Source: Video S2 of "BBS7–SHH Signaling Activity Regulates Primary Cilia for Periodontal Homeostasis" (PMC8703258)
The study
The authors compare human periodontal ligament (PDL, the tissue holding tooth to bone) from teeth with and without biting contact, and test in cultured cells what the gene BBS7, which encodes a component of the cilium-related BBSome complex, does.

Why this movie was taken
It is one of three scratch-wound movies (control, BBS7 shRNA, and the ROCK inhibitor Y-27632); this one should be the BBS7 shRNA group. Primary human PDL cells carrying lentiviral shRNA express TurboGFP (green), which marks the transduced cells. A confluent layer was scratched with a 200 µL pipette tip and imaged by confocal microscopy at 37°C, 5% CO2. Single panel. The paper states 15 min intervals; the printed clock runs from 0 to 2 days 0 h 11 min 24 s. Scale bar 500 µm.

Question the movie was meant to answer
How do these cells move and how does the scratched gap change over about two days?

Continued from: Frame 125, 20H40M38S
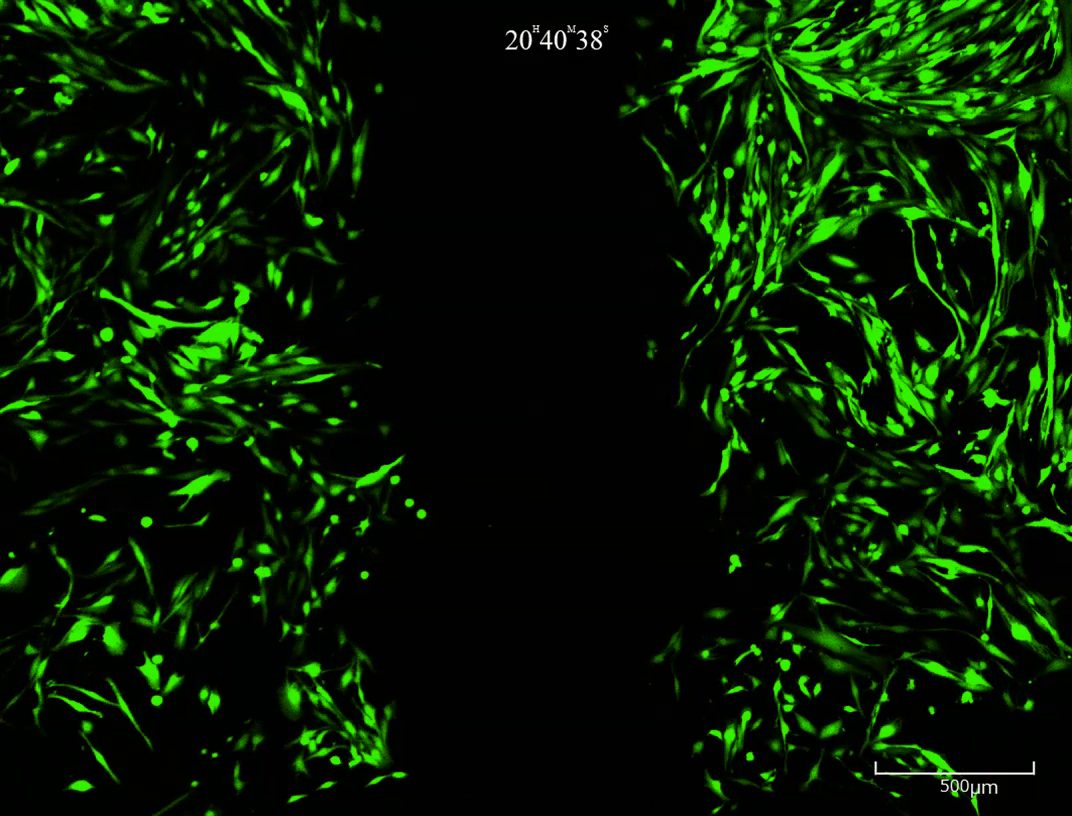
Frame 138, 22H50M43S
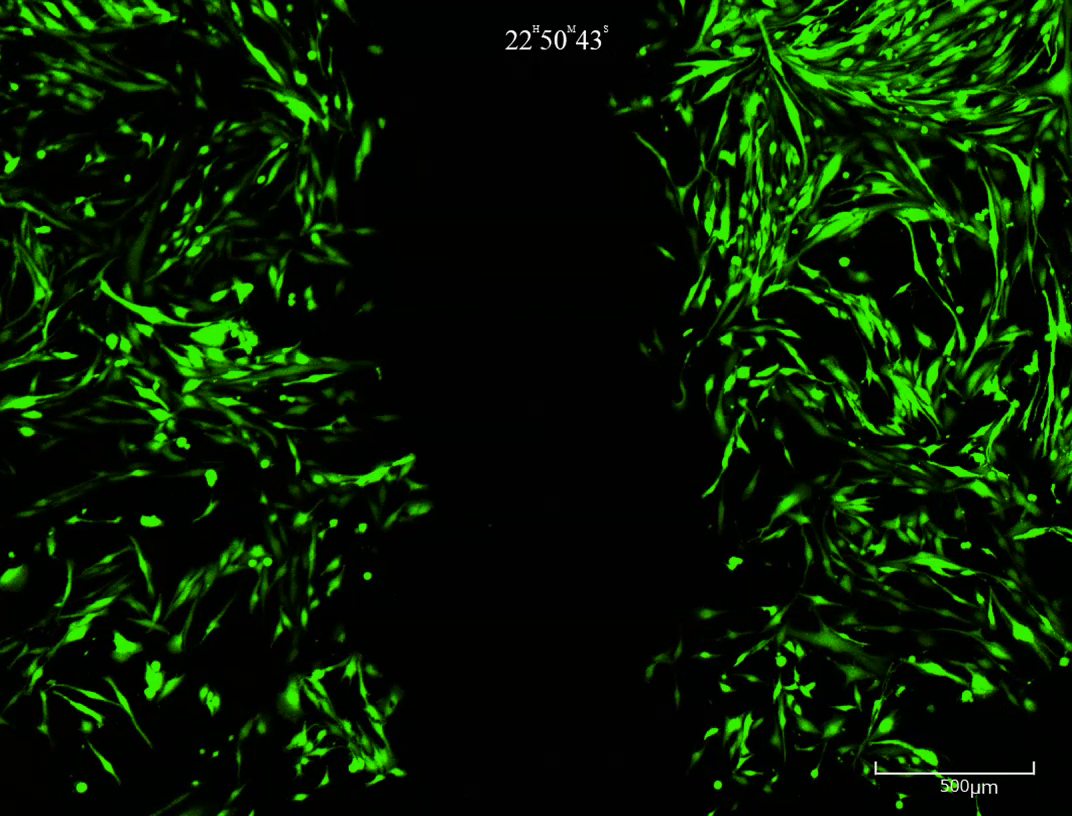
The cells that had rounded up at the front are dividing and spreading again. On the margin opposite the swirl, three neighbouring spheres pinch in two within about 40 minutes, at about 21 h, 21 h 20 min and 21 h 40 min, and by the current frame their daughters have flattened, the foremost pair as two broad cells side by side. Roughly 1 to 1.5 hours pass between rounding and cleavage, so cytokinesis works here and the pause at the front was mitotic. The daughters lie in the free space beside a longer cell pointing into the gap, which multiplies the leading group instead of costing it ground. On the swirl side, the two bodies from the lone dim cell spread into two faint cells, confirming that it divided.

Inside the swirl, a spindle cell compacts into a sphere between about 21 h 40 min and 22 h 30 min, probably another mitotic rounding. The knot's stubby cells draw out into a brush of parallel spindles. Spreading, division and neighbour alignment thus all proceed, yet labelled fronts remain about 0.85–0.9 mm apart, so the missing element is sustained, directed travel.

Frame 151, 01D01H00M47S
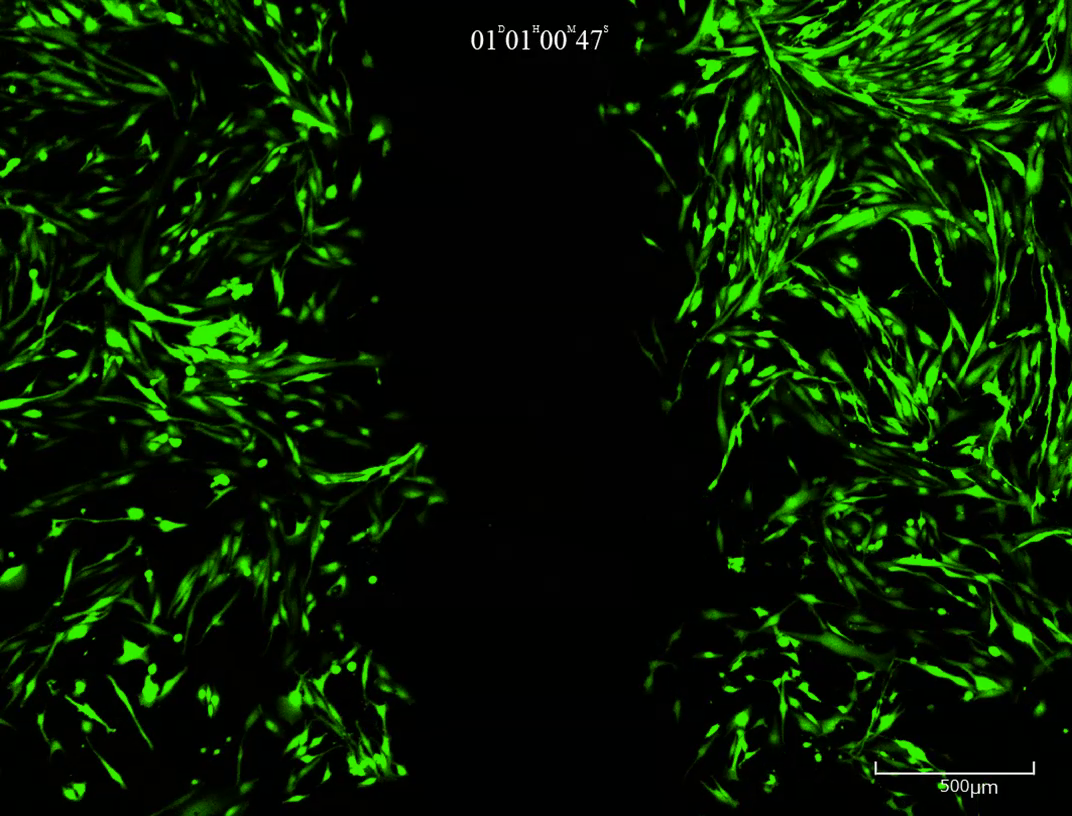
The cells are re-extending and gaining a little ground at scattered points, but the labelled fronts still stand about 0.8–0.9 mm apart over most of the wound. Opposite the swirl, the longer leading cell and the dimmer daughters of the recent divisions keep pointing into the gap and move about 30–50 µm farther. Protrusion and adhesion are probably coupled there, without recruiting the rest of that margin. On the swirl side, the two daughters of the lone dim cell stretch into slender parallel spindles along the wound, so both have rebuilt polarity but neither has turned toward the opposite side. A hooked edge process straightens mostly along it.

Inside the swirl, the recently rounded sphere pinches into two at about 23 h 10–20 min, and its daughters flatten against each other beside a neighbour. The arc-shaped cell's lower part draws up by roughly 100 µm while its upper end holds and thickens, as expected if the lower adhesion failed under tension. Below the swirl, short cells curl into a small whorl, so division and neighbour alignment are still reorganising the layer more effectively than migration is closing the wound.

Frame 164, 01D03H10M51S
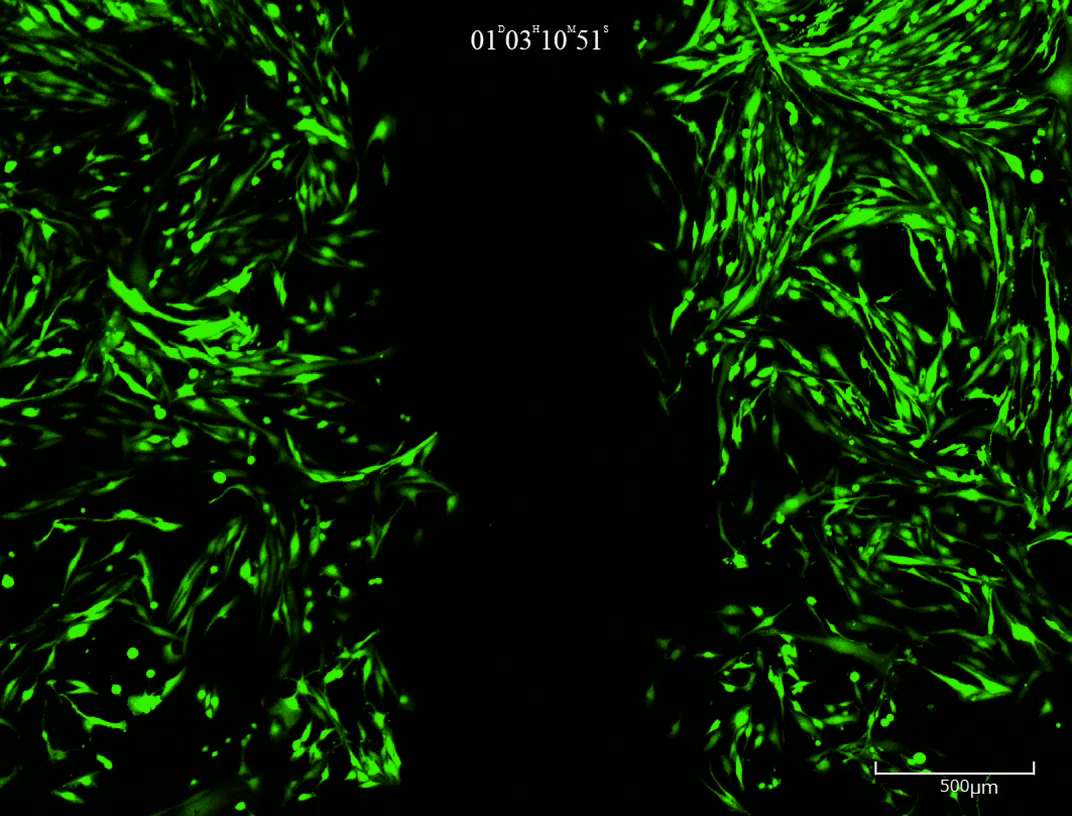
The cells keep one productive lead into the wound, while many others round up. Opposite the swirl, the long leading cell and its dim companion, a daughter of the earlier divisions there, advance about another 40–50 µm, so sustained protrusion and adhesion are possible. Few neighbours follow, and most labelled fronts remain about 0.8–0.85 mm apart. On the swirl side, an edge process thins as its material gathers farther back, while the compact cell beyond it extends a slender process along the margin: motility again without a turn into free space.

More cells round up throughout the layer. A broad cell behind the swirl draws in its long ends and is a sphere by about 26.5 hours, and a star-shaped cell far behind the other margin does likewise. Mitotic rounding or loss of adhesion could explain both.

Inside the swirl, the two daughters from the last division slide apart and become separate spread cells next to their neighbour. The small whorl below opens into aligned spindles, so it was transient.

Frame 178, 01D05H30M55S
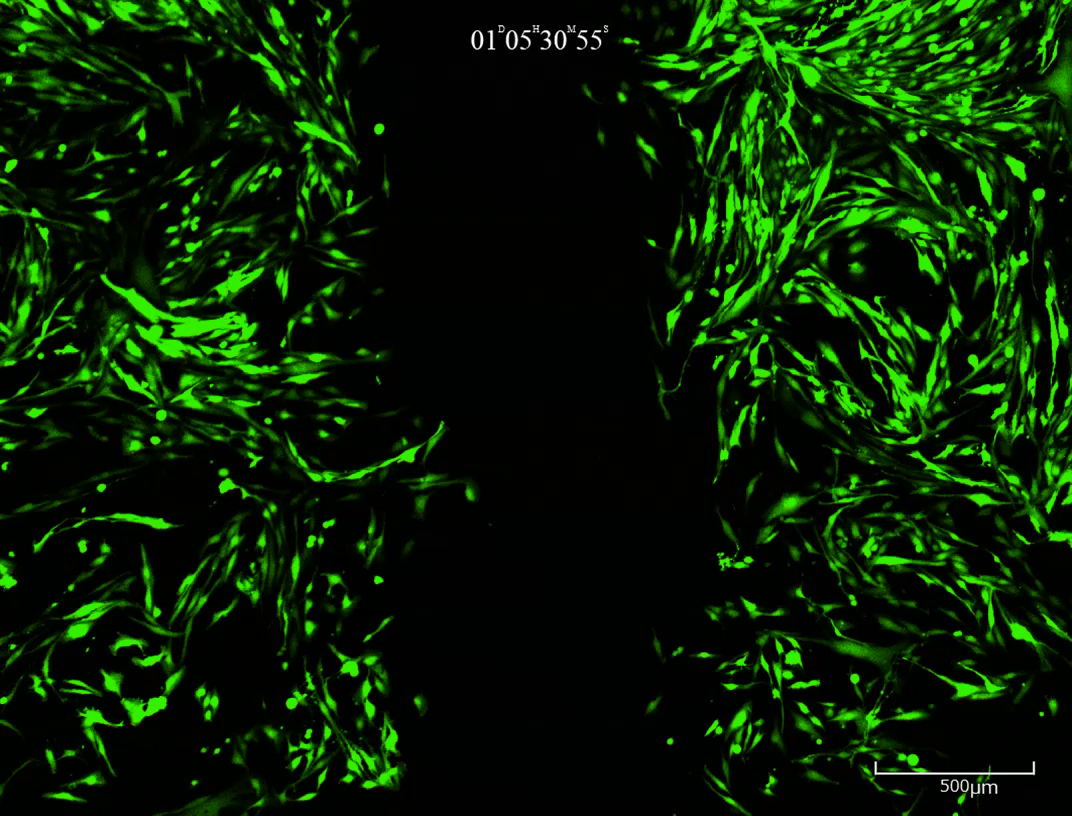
The cells are dividing and re-attaching behind the margin opposite the swirl, so the layer is gaining cells there. In its sparse area, the sphere formed from a star-shaped cell pinches into two lobes by about 28 hours, separates into two bodies within the next hour and spreads as two curved cells: mitosis followed by cytokinesis. A smaller sphere beside it flattens into a single angular cell over the same time, so re-adhesion without division also occurs.

On the same margin, the dim companion moves roughly 60 µm farther into the gap, outpacing the long leader, which gains about 20–30 µm. Elsewhere on it, a tapered edge cell rounds up. Across the wound, a slender edge cell shortens, and a margin cluster breaks into small beads, probably blebbing or dying. Most labelled fronts remain about 0.8 mm apart: division and spreading continue, but few cells turn either into directed travel.

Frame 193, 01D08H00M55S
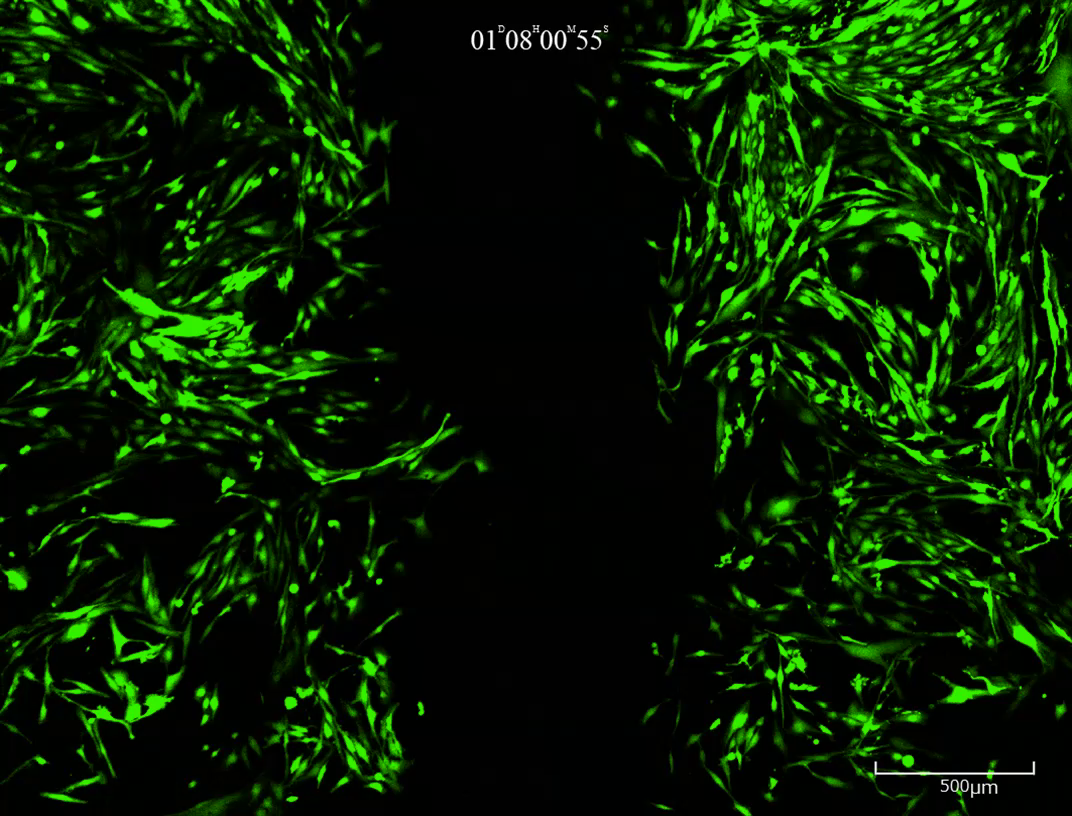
Several cells that had rounded up are spreading again, some of them as new pairs, but this adds cells and attachment more than it closes the wound. On the margin opposite the swirl, an isolated sphere pinches in two at about 30 h 10 min, and its daughters spread as a joined pair with arms on both sides. Behind the swirl, another sphere, round for about three hours, becomes bent and elongated within about an hour and stays a single cell, so here re-adhesion without division is enough. The cells that flattened earlier in the sparse area keep extending angular arms, so their recovery lasts.

The leading cell forks at its tip but gains only about 30–50 µm. Its dim companion swings obliquely, moving farther along the wound than across it, so even the best pioneers do not hold a steady heading.

On the swirl side, spindles in the converging stream shorten into rows of oval bodies, and a tapered edge cell becomes beaded, probably through adhesion loss with contraction or blebbing. Most labelled fronts remain about 0.8 mm apart.

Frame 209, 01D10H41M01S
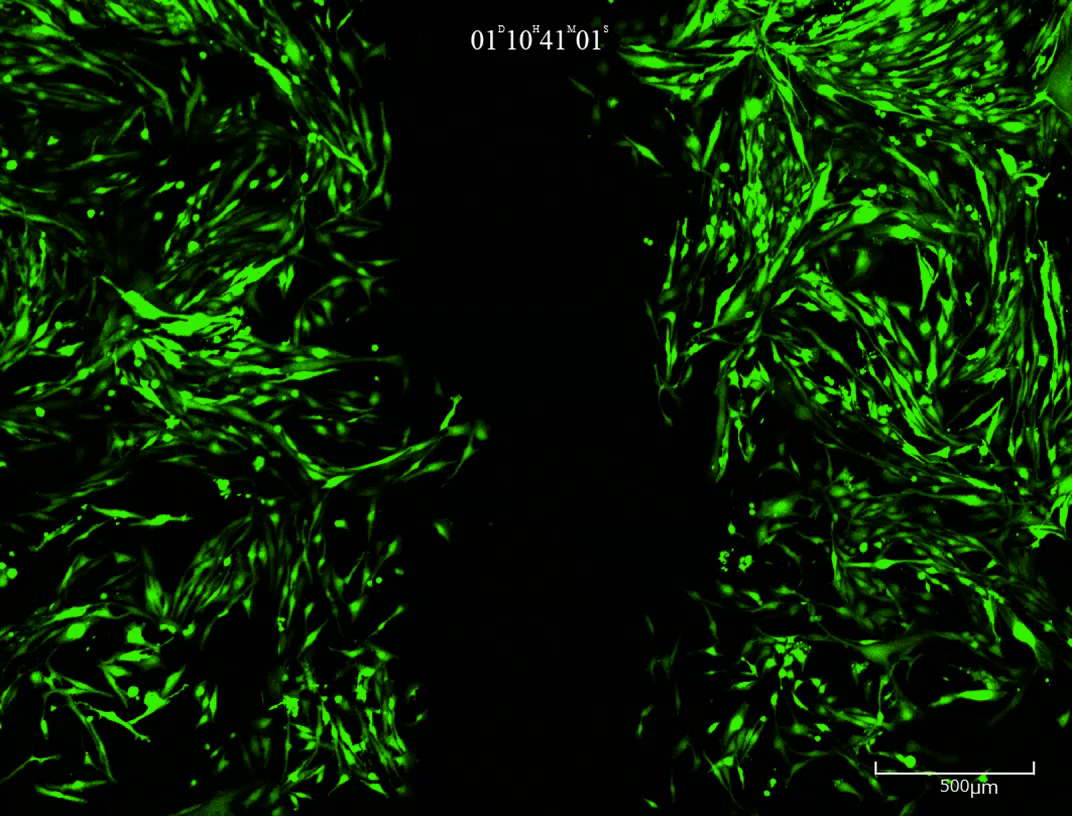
The cells keep moving, but their best pioneers now travel along the wound rather than across it, so most labelled fronts remain about 0.75 mm apart. On the margin opposite the swirl, the dim companion slides roughly 100 µm along the edge without net gain into the gap, and the long leader's forked tip shifts the same way. A separate dim cell just beyond this pair does advance, by about 60–70 µm, so directed crawling is possible without a tight file of labelled neighbours. Its advance suggests that unstable heading, rather than a general loss of motility, limits closure.

On the swirl side, adhesion is failing in places: edge spindles below the converging stream thicken into a chunky cluster by about 33.5 hours, and a small outlying cell rounds up. Farther down, a branched group separates into oval and beaded bodies, probably by retraction or, in some, blebbing and death. Inside the swirl, the formerly arc-shaped cell becomes a tapered triangle: its lower tip extends about 30 µm toward the knot while its upper end thins to a fine point under the band above, as if its upper anchorage were weakening.

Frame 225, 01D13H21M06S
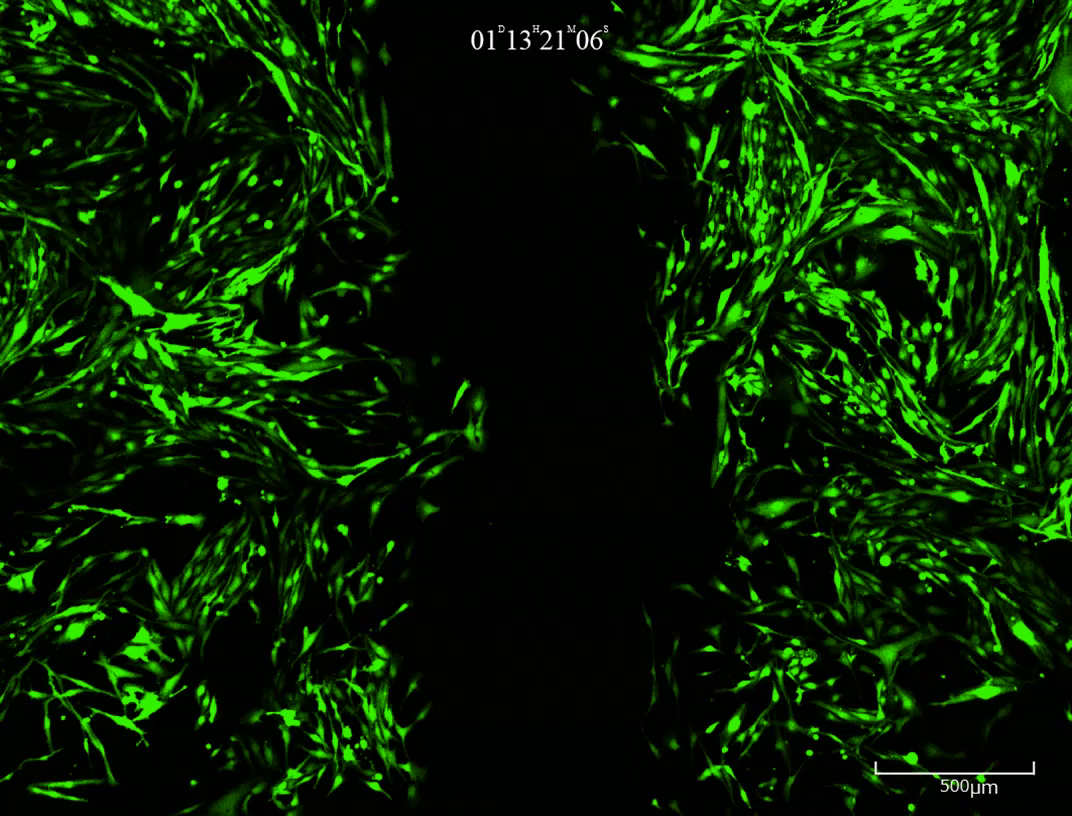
The front keeps producing cells but not distance, so most labelled fronts remain about 0.75 mm apart. Opposite the swirl, a spindle of the leading group rounds up at about 35.5 hours and pinches in two at about 36 h 10 min, and its daughters are already flattening at the tip, one drawing out along the wound. Rounding, cleavage and re-spreading take about two hours, during which this cell cannot lead. The separate dim cell broadens and drifts roughly 50 µm back toward its margin, so its advance was not kept, which strengthens the case for unstable heading.

Inside the swirl, the triangular cell lets go at its lower end and draws up into a sphere within about 50 minutes, as expected of adhesion release followed by myosin-driven contraction. It stays round for about half an hour, becomes irregular against a neighbour and is then drawn out again, so it was viable; a division hidden by that overlap cannot be excluded. A second sphere below it pinches in two at about 36 h and its halves spread beside the knot. Spindles in the lower swirl and below the converging stream gradually become a knobbly cluster, probably by contraction as they crowd together.

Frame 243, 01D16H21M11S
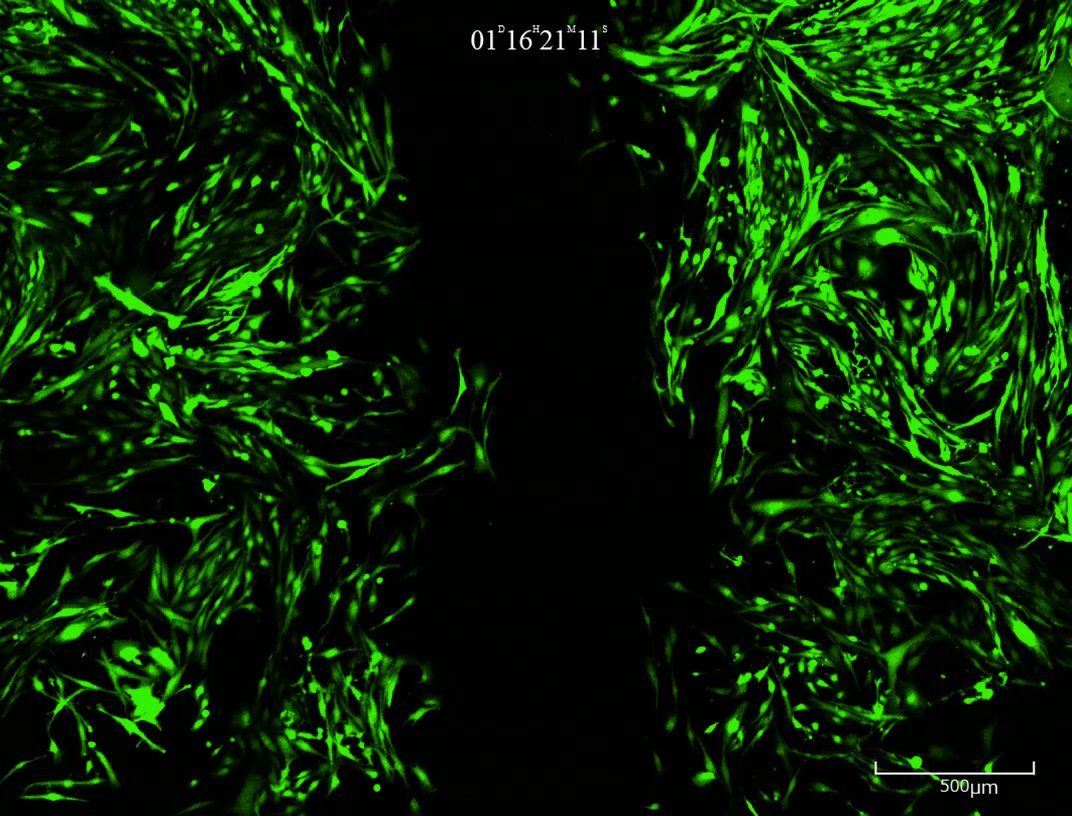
The cells keep switching between spreading and collapse, and the wound margins still gain only tens of micrometres, so most labelled fronts stand about 0.7 mm apart. Opposite the swirl, one daughter of the recent division at the tip draws out into a slender spindle lying along the wound, beside its sister and the rounder dim companion. The tip now sits roughly 30–40 µm farther out, but the new spindle's long axis runs across the path of closure, so the daughter repolarises without taking up the wound's direction.

Far behind that margin, a ring of spread cells contracts within about an hour into one dense mass that persists, probably as adhesions fail under myosin tension. Nearby, a long cell broadens at one end and sends an arm toward the aligned spindles, so attachment is not lost everywhere.

Below the swirl, a cluster of oval bodies loosens and several elongate. Most of these were therefore probably viable, making blebbing or death less likely for them. A bright spindle near them, however, breaks up into compact lobes.

